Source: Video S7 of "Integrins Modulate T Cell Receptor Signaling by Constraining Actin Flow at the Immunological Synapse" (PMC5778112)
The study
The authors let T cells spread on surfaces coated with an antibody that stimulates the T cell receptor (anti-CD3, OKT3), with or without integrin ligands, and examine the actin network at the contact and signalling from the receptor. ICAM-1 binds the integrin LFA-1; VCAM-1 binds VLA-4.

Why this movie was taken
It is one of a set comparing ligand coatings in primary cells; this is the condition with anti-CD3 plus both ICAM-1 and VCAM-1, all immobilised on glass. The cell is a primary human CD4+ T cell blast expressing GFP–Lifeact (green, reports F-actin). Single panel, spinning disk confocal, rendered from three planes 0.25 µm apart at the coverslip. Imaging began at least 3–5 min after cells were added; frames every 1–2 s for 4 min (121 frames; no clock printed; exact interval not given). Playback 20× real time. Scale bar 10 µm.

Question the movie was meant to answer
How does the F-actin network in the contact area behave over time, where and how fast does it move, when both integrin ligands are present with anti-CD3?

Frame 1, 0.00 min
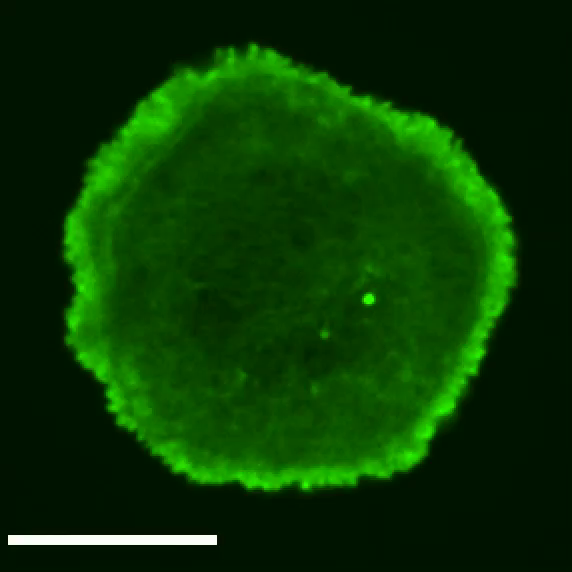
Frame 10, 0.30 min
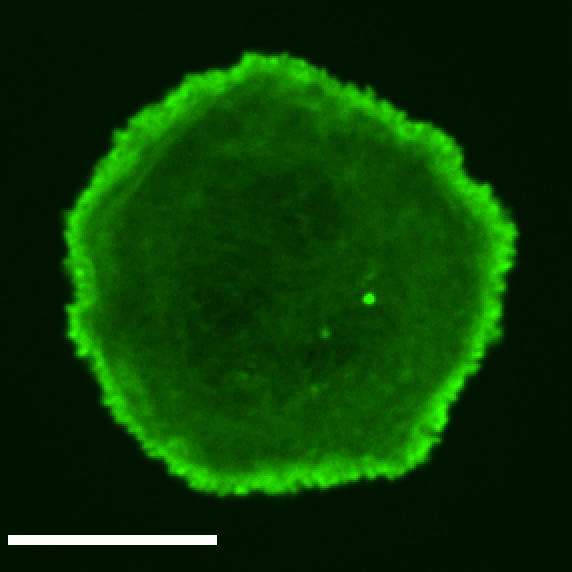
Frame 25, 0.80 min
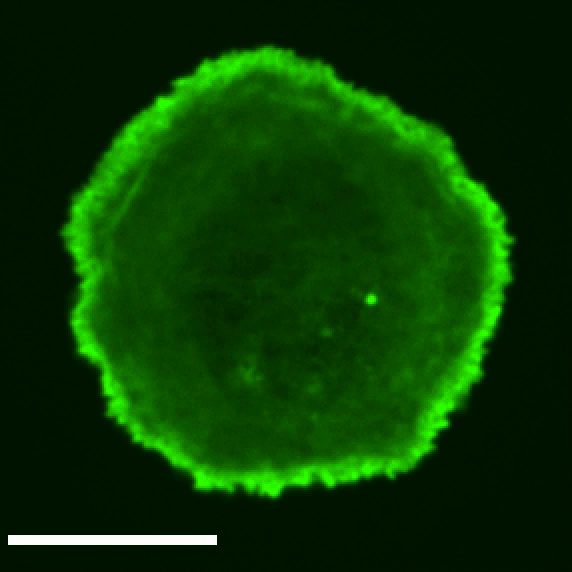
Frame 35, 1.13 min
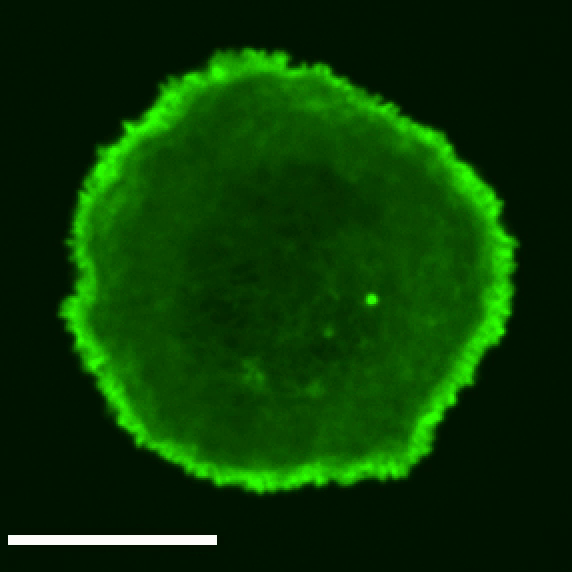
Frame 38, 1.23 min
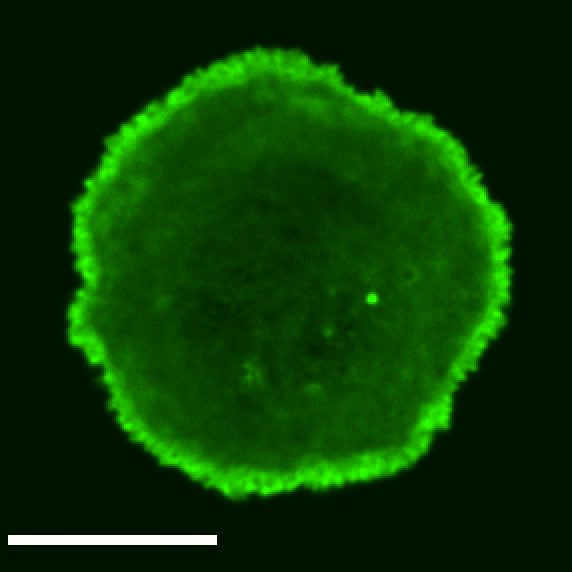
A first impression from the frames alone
Inward actin flow is slow, short-range and lost within about 3 µm of the margin, with no streaming toward the centre. Seen: successive arcs (about 0.43-0.90, 2.03-2.33 and 2.47-2.77 min) creep inward 0.5-0.9 µm at roughly 20-60 nm/s if frames are 2 s apart, then usually fade about 2.5 µm inside the edge. Interior features stay put. Known: T cells on TCR stimulus usually show lamellipodial flow continuing into a contractile arc belt. Inference: with both ICAM-1 and VCAM-1 present, LFA-1 and VLA-4 may hold the network so that it disassembles near where it forms. The short range, and not only the low speed, deserves attention, because it would change how far actin could drag receptor clusters. One cell cannot assign the cause.

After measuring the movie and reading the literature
Slow inward actin flow fades toward cell centre
In the one T cell filmed on both adhesion ligands, the actin skeleton creeps inward at about 50 nm per second all round the edge, as the paper reports; its bright arcs fade after about 3 micrometres, but fainter inward movement is still measurable to about 4.5-5 micrometres, so there is no sharp 3-micrometre limit.

What cannot be tested comes first: only one cell was filmed on both ligands, individual arcs were not tracked, and neither actin turnover nor integrin dependence was measured. Any cause is therefore inferred.

The cell keeps a steady outline while its actin network creeps inward. The first reader saw slow arcs dying about 3 µm from the margin, nothing flowing beyond, and a quiet interior. The speed is right; the sharp limit and quiet interior are not.

I unwrapped the contact along radial rays and asked at each depth whether texture moves inward more than outward. Between 2 and 3.5 µm inside the edge it moves at about 54-60 nm/s, slowing to about 30 by 5 µm, taking 2 s per frame; drift is only 1-2 nm/s. Motion is inward in 12 of 12 sectors at 4-5 µm and 9 of 12 at 4.5-5.5 µm, but not significant at 5-6 µm. Upper-left bright arcs do end near 3 µm, while fainter streaks on the right and top reach 4-6 µm. Added streaks of 4% contrast were recovered at 6 µm; 2% streaks were marginal.

The centre is not still: its texture slides toward the lower left at about 22 nm/s in 3 of 3 thirds of the movie. This is a sweep across the middle, of unknown origin, and it may contaminate scores deeper than 4.5 µm.

Flow slows with depth in 5 of 5 comparison movies, and in none is it lost by 3 µm. But evidence also runs against a purely ordinary reading. Among four primary cells, one per coating, this one has the shortest clear reach, about 5 µm against 5.5-6 with VCAM-1 and at least 7 with ICAM-1 or anti-CD3 alone. Patch displacements at that depth are slower too, 19 nm/s against 33 and 80.

The paper already reports the slowing: about 54 nm/s in primary cells on both ligands against 162 on anti-CD3 alone (Fig 1F), with speed against radius for Jurkat cells only (Fig 1B), and attributes it to drag through talin and vinculin. I found no travel distance or primary-cell radial profile there. In other spreading cells adhesions set a boundary between fast and slow flow; in B cells LFA-1 promotes the inner arcs.

My conclusion, about 75% likely, is reported integrin-slowed flow that decelerates and dims inward, with the 3 µm limit set by arc brightness. Early loss of the network through both integrins together remains possible, about 12%, and untested.

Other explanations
1. Early network disassembly or loss of an inner arc belt because both integrins are engaged (reader's idea): about 12%. For: S7 has the shortest reach of 4 primary cells, and its arcs end near 3 µm while S5 arcs continue to 4-5 µm. Against: motion in 12 of 12 blocks at 4-5 µm; no step; one cell; turnover never measured.
2. Short reach from cell-to-cell variation or spreading stage, not ligands: about 10%. For: paper says primary cells are heterogeneous in VLA-4 and flow. Against: nothing here separates it from 1.
3. Drift, flicker or compression mimicking flow: under 3%. Drift is 1-2 nm/s, frame-wide flicker was removed, and motion is inward in 12 of 12 blocks.
4. Edge ruffling rather than translocation: possible in the outer ~1.5 µm, not for streaks at 2-4.5 µm.
5. The central sweep counted as inward flow: probably explains positive scores at 5-7 µm in 90-150 degree blocks with negative ones at 210-300, and may add to 4.5-5.5 µm; not to the all-round signal at 2-4 µm.

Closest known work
Nearest: PMC5778112 (source, opened): same cells, ligands and speed; radial speed in Jurkat only. Left as new: only a one-cell estimate that faint inward motion reaches 4.5-5 µm while bright arcs end near 3 µm, and a slow central sweep.
PMC6156151 (opened, passages): same group's review; integrin slowing of flow, spread over microns; nothing on range in passages read. It cites Nguyen 2008 (VLA-4 slows flow in a T cell line), not opened.
PMC2535565 (opened, passages): in spreading non-immune cells nascent adhesions locally block fast flow and set the fast/slow boundary; slow flow persists behind it. Different cells; no T cell ligands.
PMC9142150 (opened, passages): B cells; outer flow 2.89 and inner arc flow 1.07 µm/min, with LFA-1/ICAM-1 promoting the inner arcs. Opposite direction from a shortening effect.
PMC5560663 (opened, passages): T cell outer and inner actin networks with distinct inward rates carry receptor clusters; no VCAM-1 comparison seen.
PMC3290643 and PMC3373411 unavailable.

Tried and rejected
Correlation without temporal high-pass was dominated by static texture (S7 peak 0-18 nm/s) and replaced in a check. Patch displacement in S7 failed beyond r=7 µm (correlation 0.11-0.13, wild vectors) though it worked in S5 and S6; within thirds of the movie r 6-7 µm is also noisy (SEM 6-36 nm/s), so only whole-movie r<7 µm is quoted. Cross-depth correlation lost signal within about 2 µm in S7, but also in S6 and S1 where flow plainly goes deeper, so it cannot set a range. The outermost 1.5 µm and S4 speeds near 240 nm/s (search limit) are not firm. Individual arcs were not counted or tracked, so the reader's 0.5-0.9 µm travel per arc was not tested.

